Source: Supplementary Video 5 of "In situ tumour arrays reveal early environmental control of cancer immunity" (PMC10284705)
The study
The authors laser-drill many small pores in mouse skin, seed each with fluorescent tumour cells, and follow the individual tumours and their immune cells by live microscopy.

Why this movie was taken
It belongs to the tests of a calcium reporter intended to read out T cell attack on tumour cells in vivo. The tumour is made of KPP mouse pancreatic cancer cells expressing mTagBFP2 (blue, marks tumour cells), GCaMP6 (green, brighter when calcium rises) and human HER2. The host is a nude mouse (the related figure legend says Rag2-deficient); this appears to be the condition without transferred T cells. In the related figure, red is tdTomato T cells. In vivo two-photon imaging, about 12 days after seeding according to that legend. Single panel; scale bar 50 µm; printed clock (h:min:s) runs from 0 to about 15 min. The methods give one image every 90 s for this type of imaging; the interval here is not confirmed.

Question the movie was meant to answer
What does the calcium signal in the tumour cells do over time in this host, and where?

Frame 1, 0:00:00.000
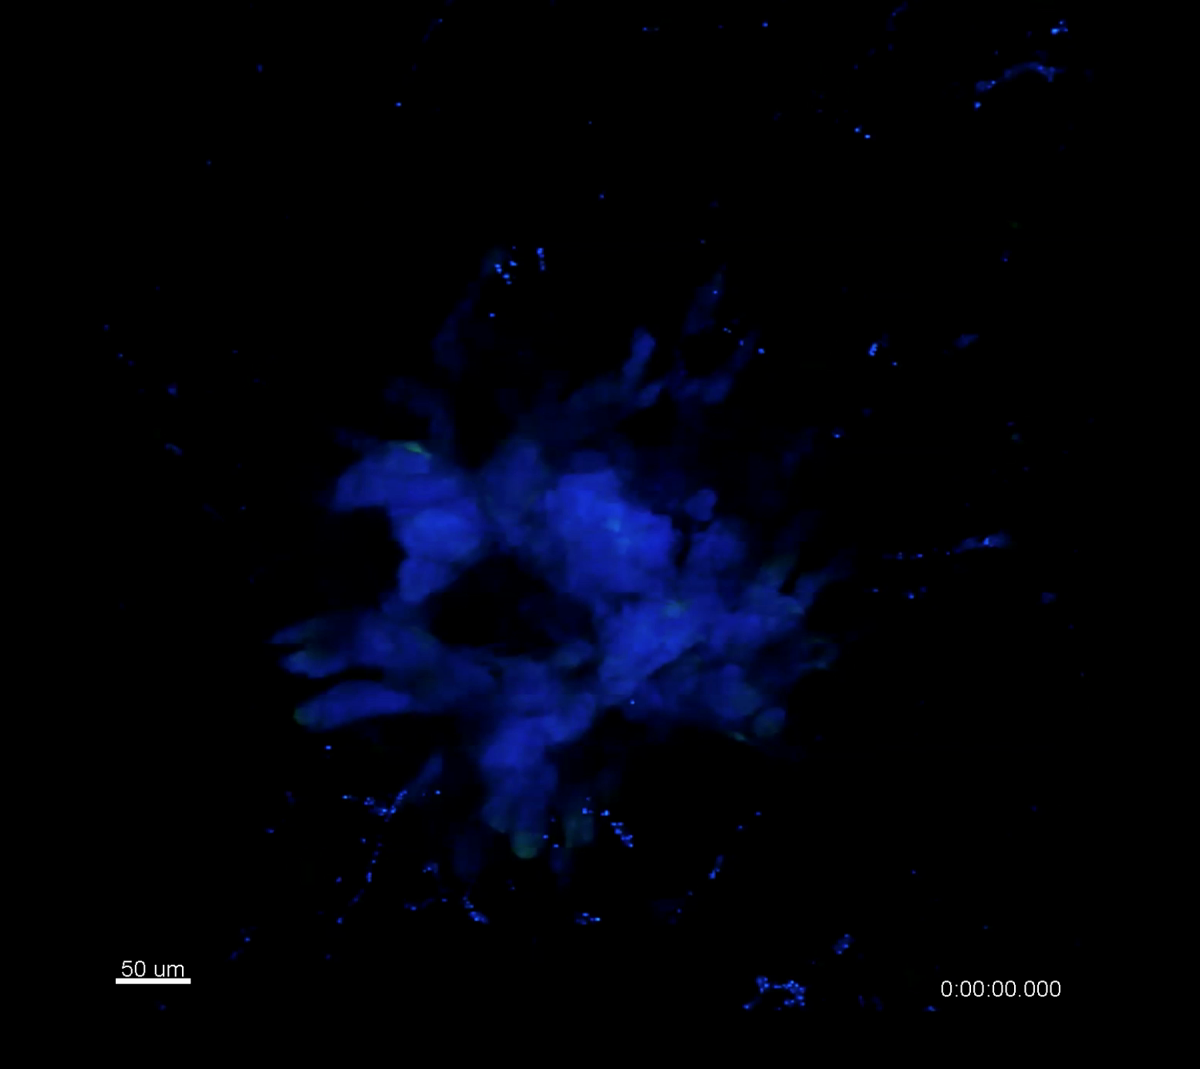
These pancreatic tumour cells have grown into a small tumour in living skin, and their calcium is mostly near rest. mTagBFP2 marks a compact, lobed mass around an unlabelled centre, with elongated cells and strands radiating outward, a shape that suggests invasion into the dermis, although one frame cannot show movement. The centre could be matrix, dead tissue or a gap left by the pore.

Cells normally hold cytosolic calcium near 100 nM by pumping it into the endoplasmic reticulum and out across the plasma membrane. Store release or channel opening raises it briefly, and GCaMP6 brightens as calcium binds its calmodulin domain. In other work, perforin pores from killer lymphocytes let calcium flood into the target, which is why the reporter might register T cell attack. This host lacks that T cell arm, so the movie probes the tumour's own background activity; NK cells probably remain.

GCaMP6 is dim in most cells, with modest signal in a few cells at the outer margin and tips of strands, and small spots within the mass. Whether these are calcium rises or unequal reporter expression needs time to tell. No tdTomato T cells are evident. The punctate chains outside are probably autofluorescent granules in host cells or tumour debris they engulfed.

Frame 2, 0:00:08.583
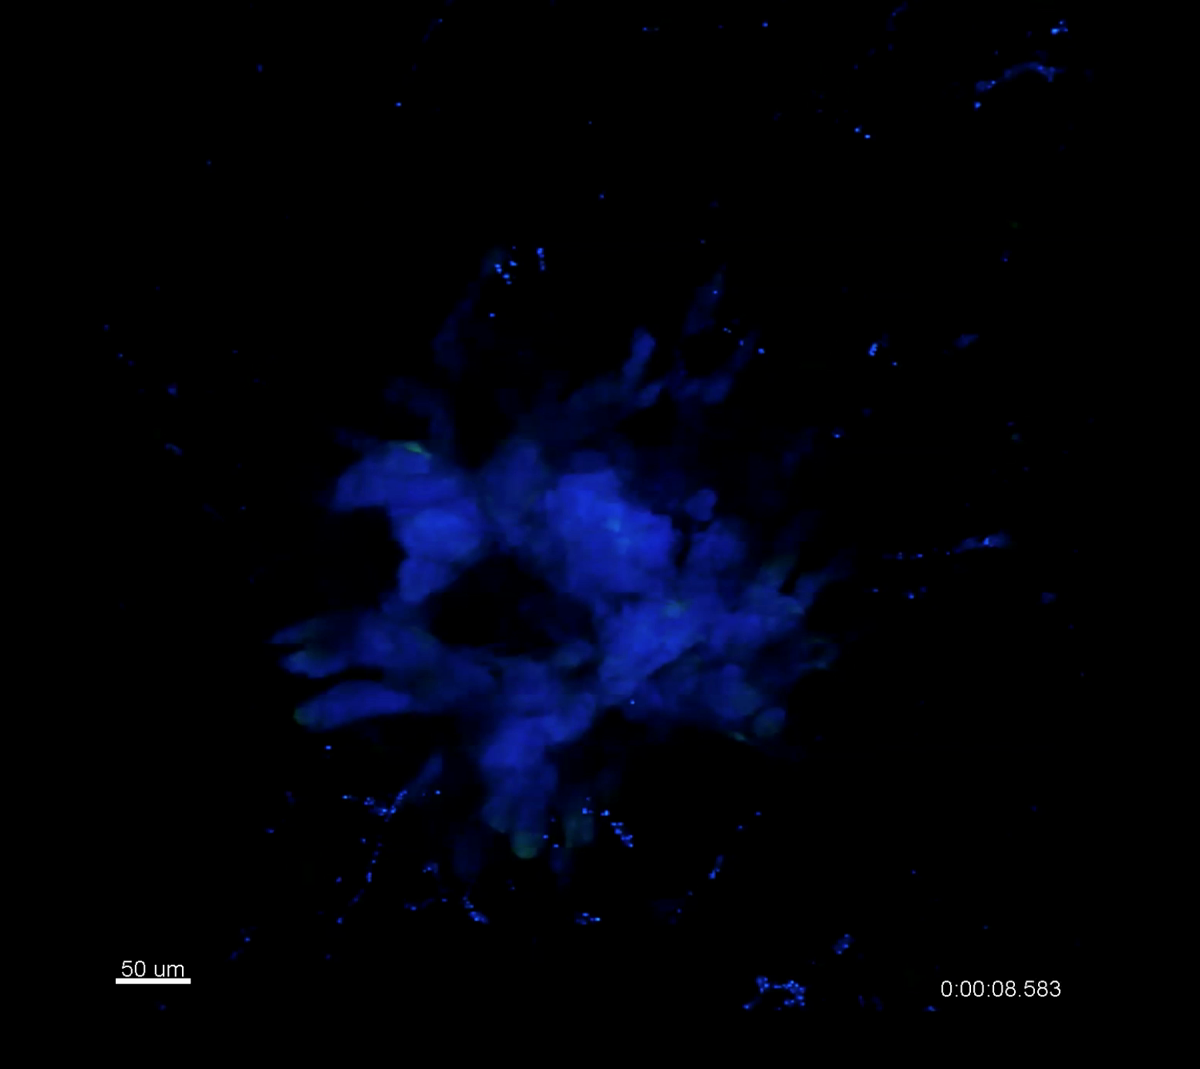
The tumour cells show no visible calcium change over these 8.6 seconds. GCaMP6 keeps the same modest level in the same few cells at the outer margin, strand tips and spots within the mass, and no resting cell has lit up. The mTagBFP2 outline is also unchanged, as expected, since cells crawling through dermis usually move a micrometre or less in this time.

This is weak evidence for steady calcium. If a volume was acquired only every 90 s, the frame may simply repeat the first one under an advancing clock, and the near-perfect match fits that. If it is a new measurement, it argues only against fast changes within seconds; store-release transients in non-excitable cells often last tens of seconds. The dim GCaMP6-positive cells could therefore still be holding slightly raised calcium or simply expressing more reporter.

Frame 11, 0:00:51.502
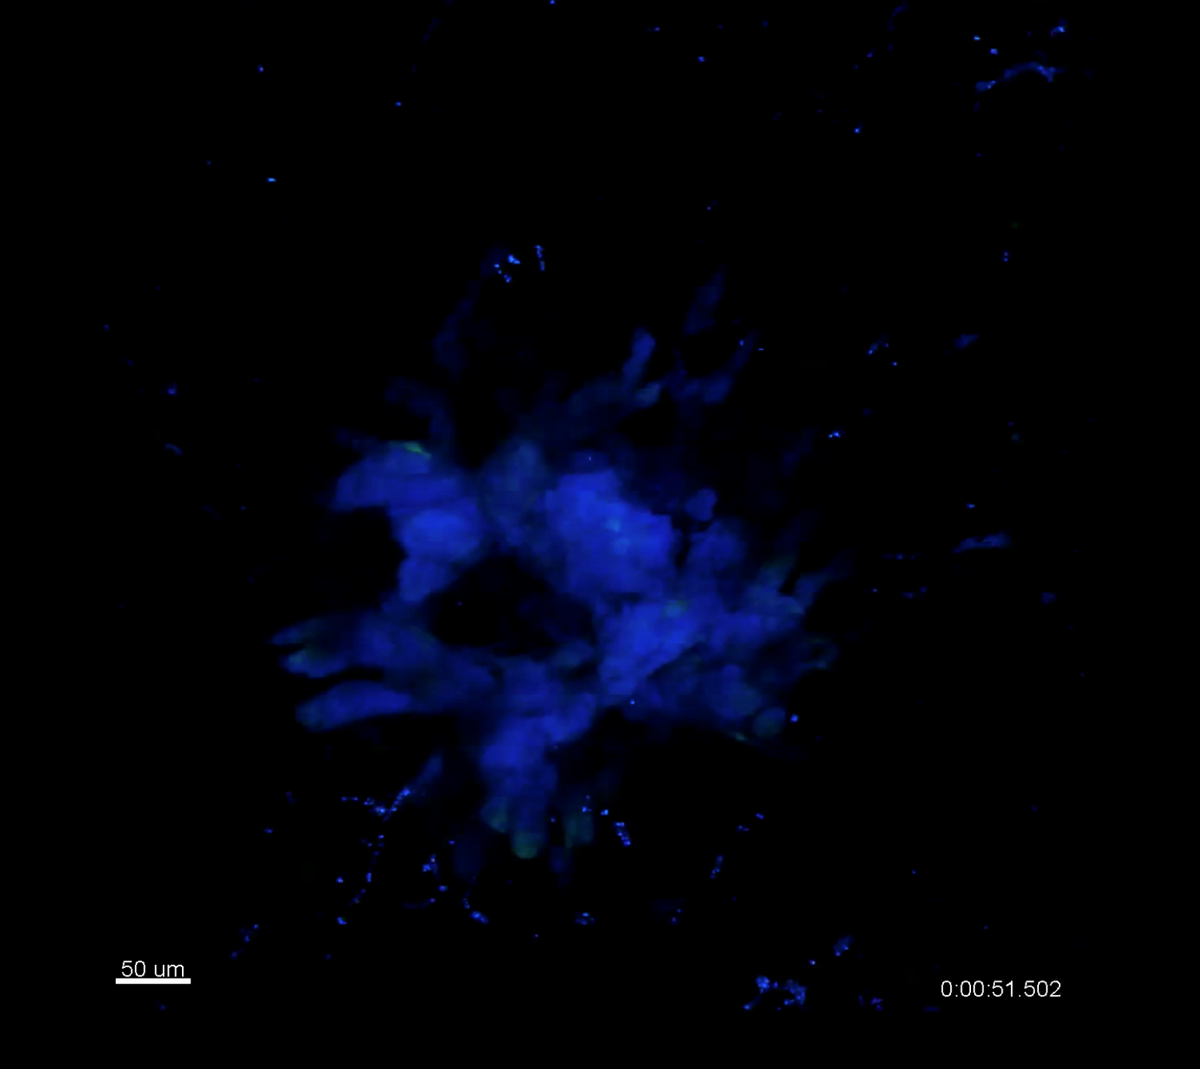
A few tumour cells changed their calcium independently while most stayed near rest. GCaMP6 faded at the tip of one elongated cell on the tumour's flank, and rose in a cell within the lowest lobe, just beside the tip cell that was already positive, and more faintly in a rounded part of the upper mass. With mTagBFP2 and cell shape steady, a real calcium shift is likelier than changed expression or movement, although the changes are small and a single time step cannot exclude noise. Probably these are brief store releases, cleared by pumps, or short entry through channels. The other dim positive cells held steady, so unequal expression still fits them.

Outside the tumour about three quarters of the granules kept their places along the chains while some bright ones vanished or appeared. That fits a mostly fixed scaffold, such as matrix-bound debris or cargo in stationary cells, with some particles moving or changing depth.

The earlier match was a repeated volume, so it said nothing about calcium stability. The picture changed only by this clock time, so up to about 51 s separates the two measurements.

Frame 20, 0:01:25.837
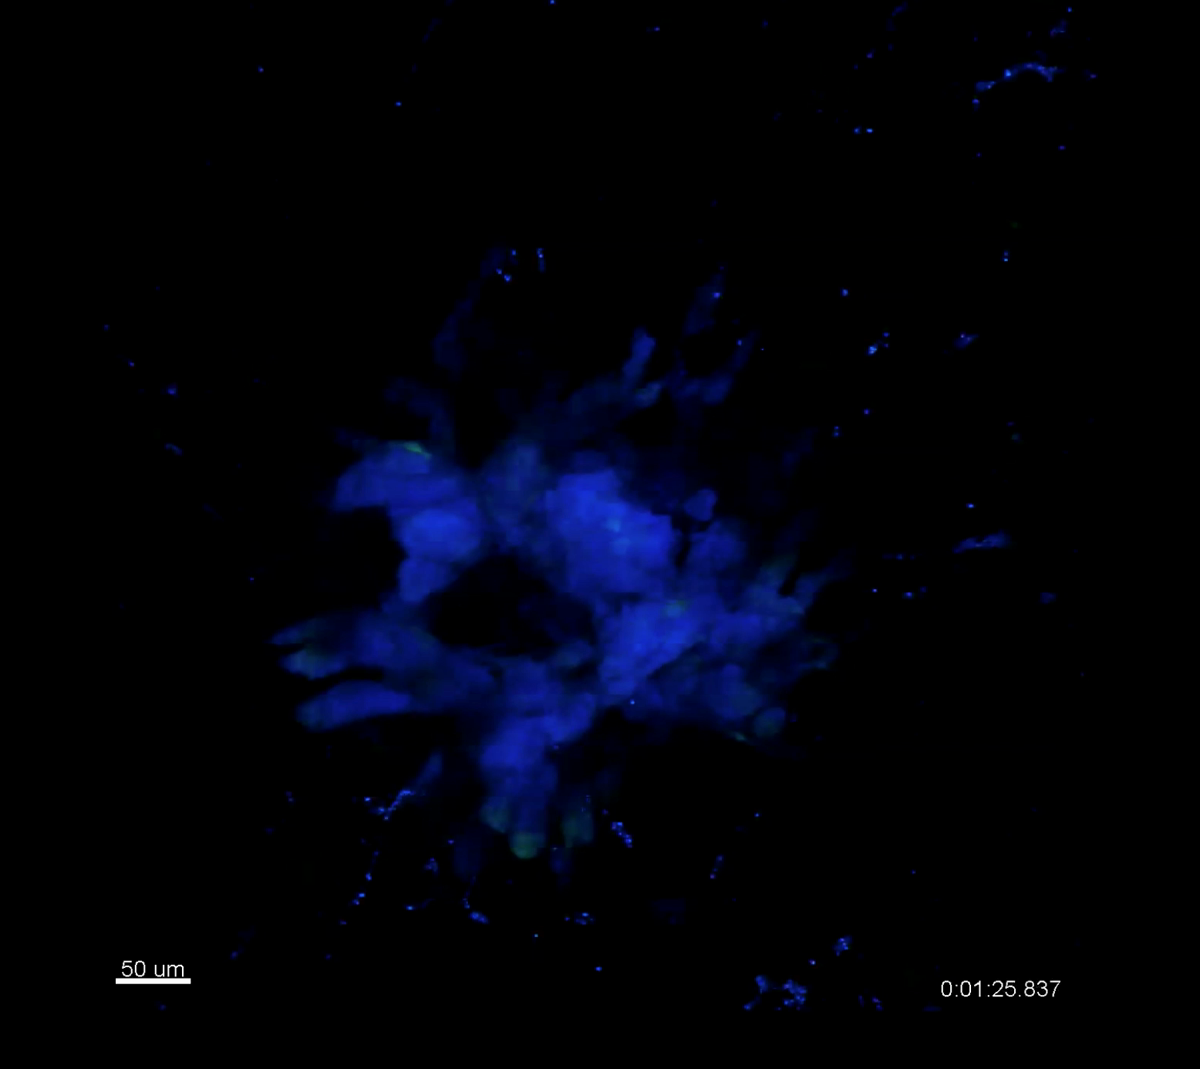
The tumour cells kept nearly the same calcium pattern in this new measurement, with two modest rises. GCaMP6 increased by about a fifth in the lowest lobe's tip cell and by about a quarter near the outer end of one flank cell. The cell at the upper edge and the spots within the mass are about as bright as before, and no resting cell has fired. The cell beside the lowest tip is still raised, so a brief, quickly cleared store release now fits it less well. Slow calcium entry, or repeated releases that the sampling misses, remain possible. The flank tip that had faded stays dim. In most positive cells, the steadiness still fits unequal reporter expression.

Most granules outside the tumour again kept their places, with a minority fading or appearing, while the mTagBFP2 mass held its shape. Some host-cell cargo may be moving or leaving the imaged depth, but the chains themselves are stable.

The image held, then updated at this clock time, 34 s after the last update, so volumes come well under 90 s apart.

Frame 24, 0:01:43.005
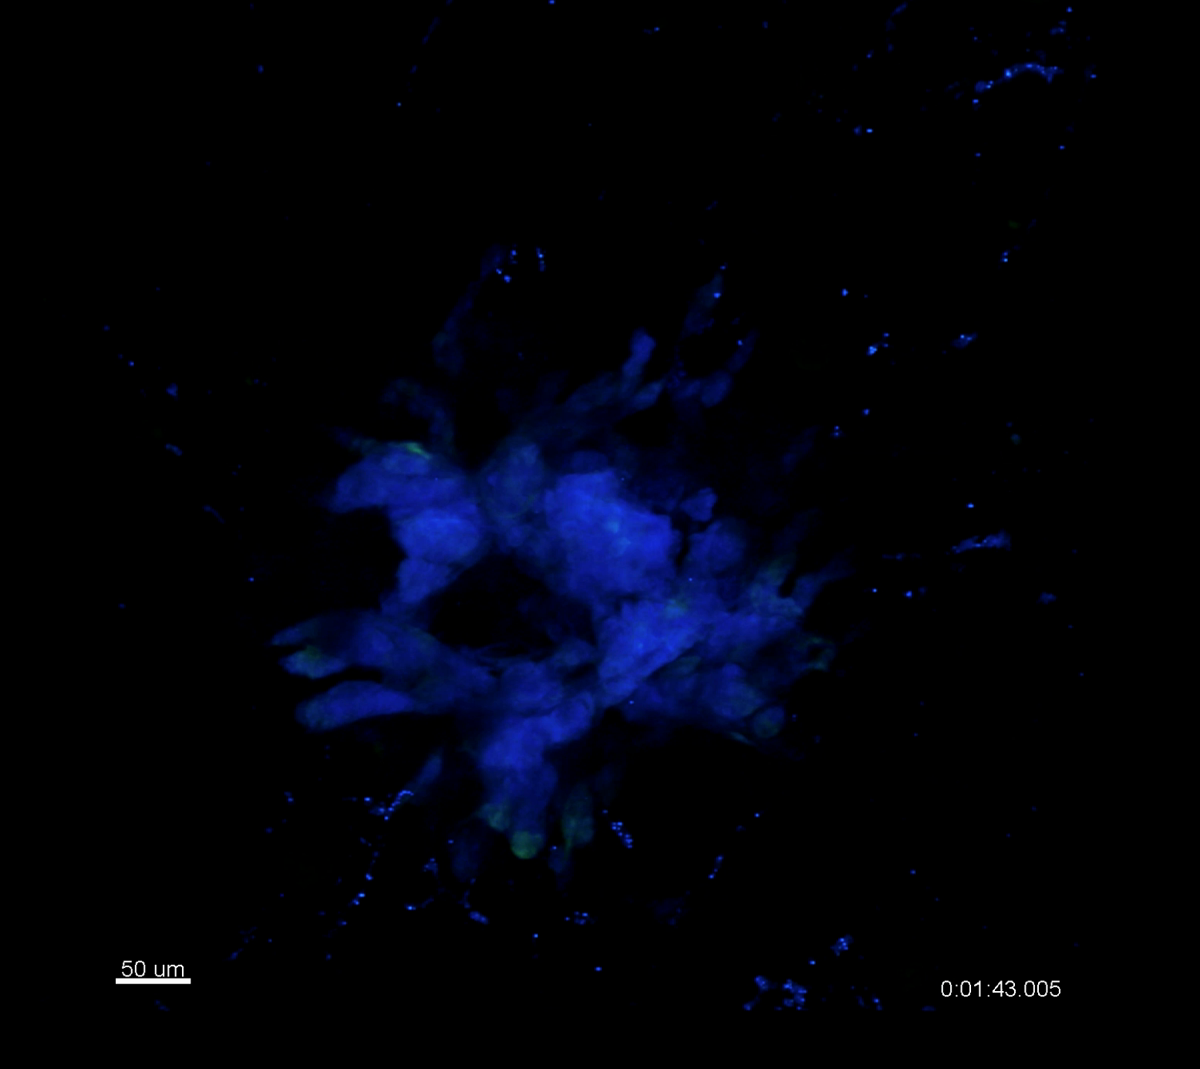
The tumour cells have not been measured again in these 17 seconds, so their calcium could have changed unseen. Cells, strands and granules look crisper everywhere at once, which is the video compression refreshing the volume from 1:25, not a response, and no GCaMP6-positive cell appears or disappears.

The extra detail does clarify the anatomy. The GCaMP6-positive cell beside the lowest tip is a tapered, elongated body, so this tumour cell probably extends outward along dermal matrix. Signal remains modest in the cell at the upper edge, in the lowest lobe and along the outer flanks. Unequal reporter expression, or a slightly raised resting calcium, both fit these cells, and this frame cannot separate them.

Faint granules come into view along the existing chains, so many of those that seemed missing were only hidden by compression. This weakens any claim of rapid cargo movement, but the earlier small calcium shifts appeared when new volumes arrived and still stand.

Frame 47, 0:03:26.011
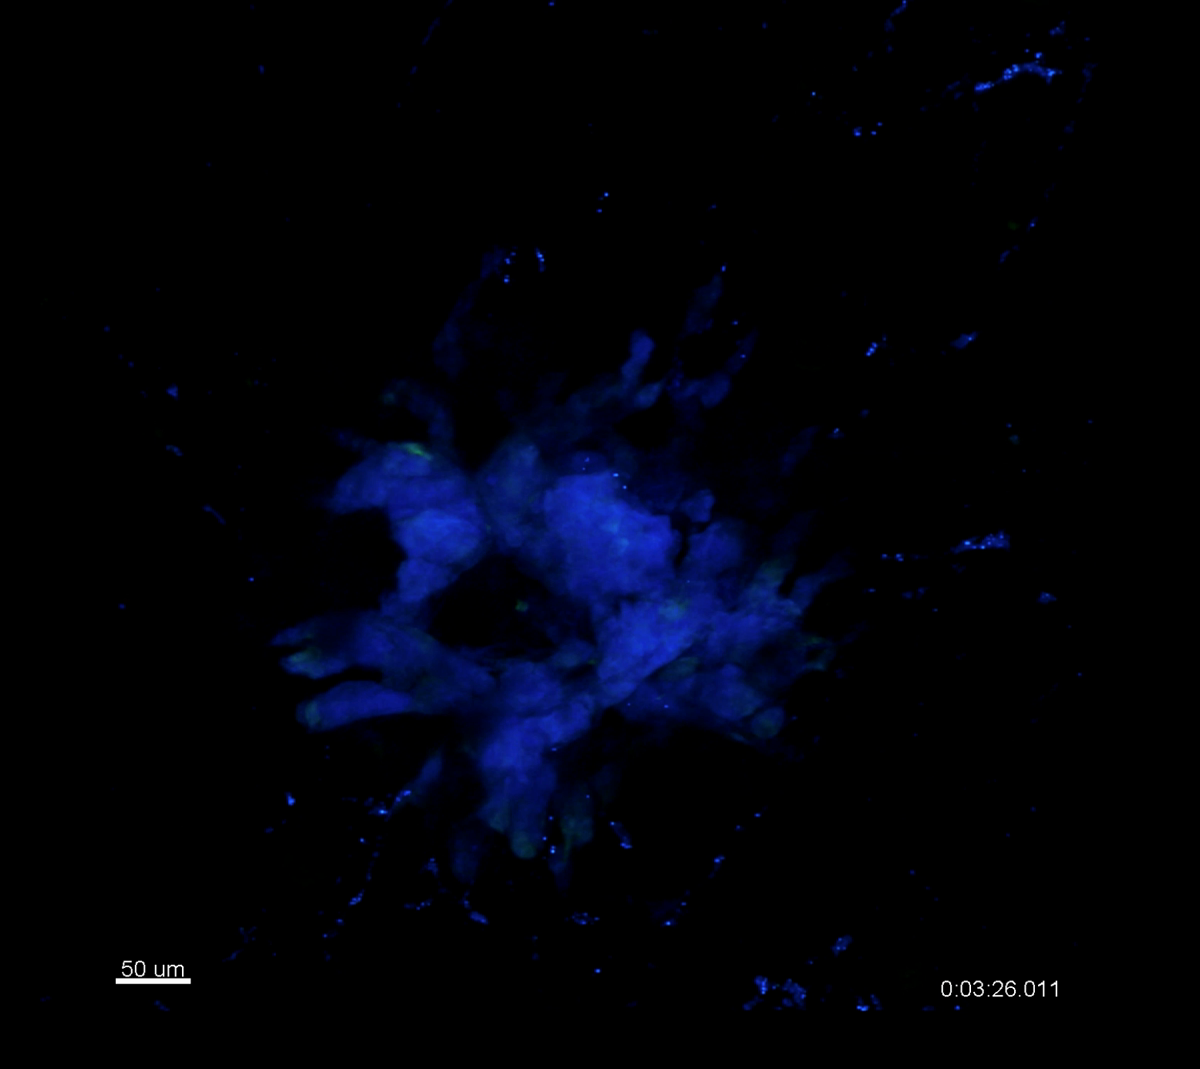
Single tumour cells are now raising their calcium briefly and recovering, while the rest of the mass stays near rest. At 2:43 one spindle-shaped cell, tucked under the large lobe on the side away from the unlabelled centre, brightened in GCaMP6 along its whole body. By 3:17 it was back close to its earlier dim level. A cell in a strand on the upper side rose more faintly in the same volume and also recovered. Steady mTagBFP2 and such fast recovery point to calcium rather than expression. A store release, perhaps driven by IP3, followed by pumping is the likely cause. Neighbours did not follow, so no wave spread, and the quick reversal argues against lasting membrane damage.

The lowest-lobe cells dimmed, the side cell by 2:00 and the tip cell in steps to 3:17, so part of their signal was probably slowly falling calcium. At 3:17 a small GCaMP6 spot also appeared in the centre, at the tip of a faint mTagBFP2-positive strip that was already there, so it may be a calcium rise in a thin tumour cell or process.

Most granules keep their places from volume to volume while a few bright ones appear or vanish, so the chains look stable with limited movement or depth change.

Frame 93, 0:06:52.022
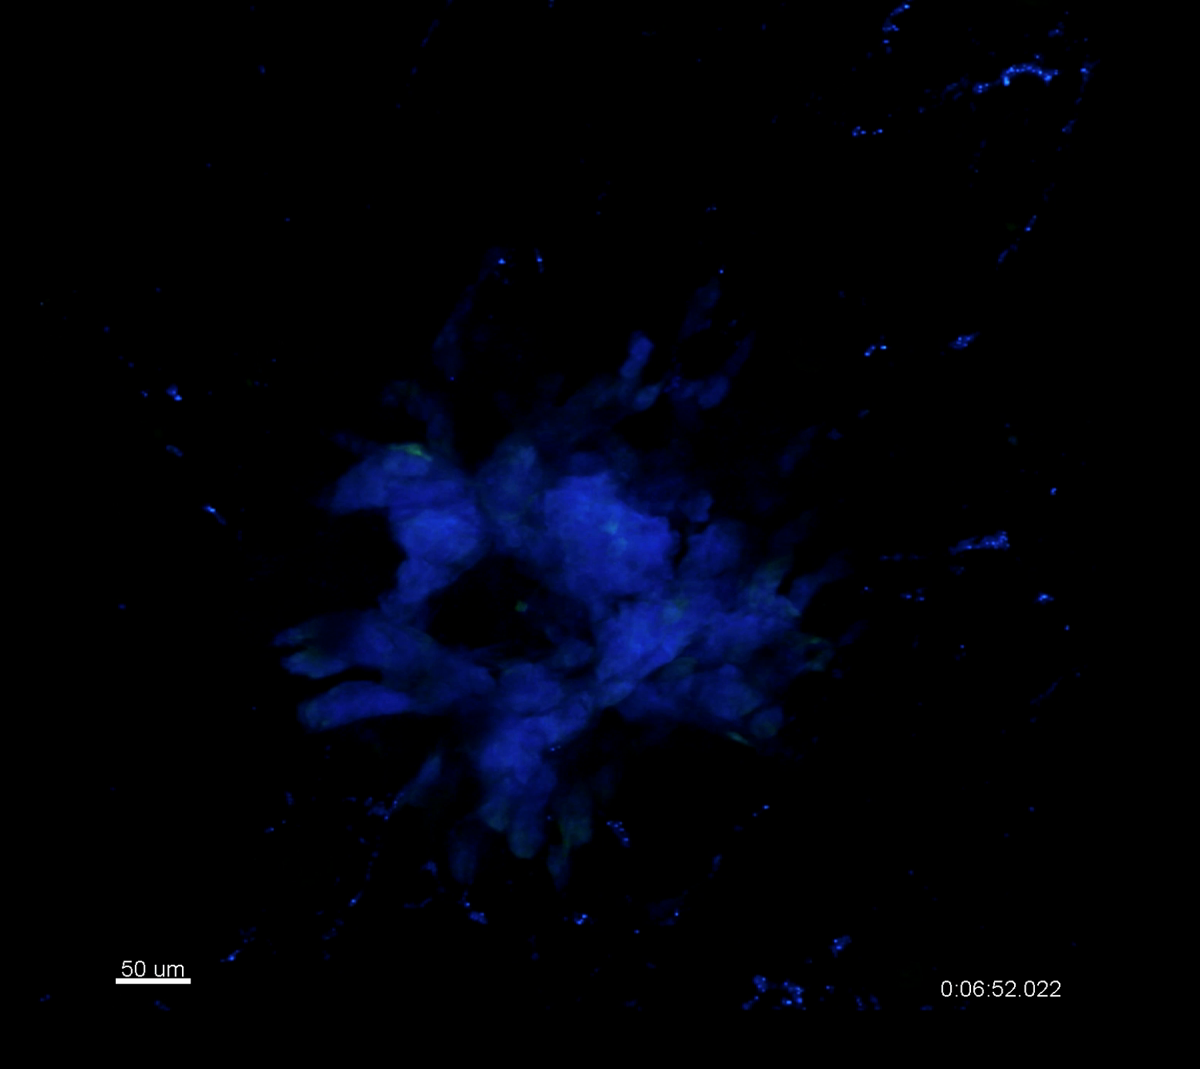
Individual tumour cells are firing brief, separate calcium transients at strand tips, lobe margins and within the mass. At 4:00 the rounded tip of a strand reaching out above the mass flashed strongly in GCaMP6 and had almost recovered by 4:35. In the same volume the spindle-shaped cell under the large lobe fired again, about half as strongly as at 2:43. The outer end of a flank cell brightened at 4:35 and faded by 5:17.

In the lowest lobe, the tip cell was rising by 5:17, bright at 5:52 and dim again at 6:35, with mTagBFP2 and shape steady. A cell off that lobe lit up at 5:52 and faded with it. It has little visible mTagBFP2, so it is probably a deep or weakly expressing tumour cell. The tapered cell between them did not follow, which favours a shared local stimulus or coincidence over a wave. By now a slender cell on the opposite flank has brightened modestly.

Most flashes fill only one volume, so they last less than about 80 s, which suits store release and pumping. With no visible T cells, a short flash alone cannot report T cell attack.

The central spot vanished at 4:35 and returned at 6:35 in exactly the same place over unchanged mTagBFP2, so a calcium-active tumour process now fits better than debris.

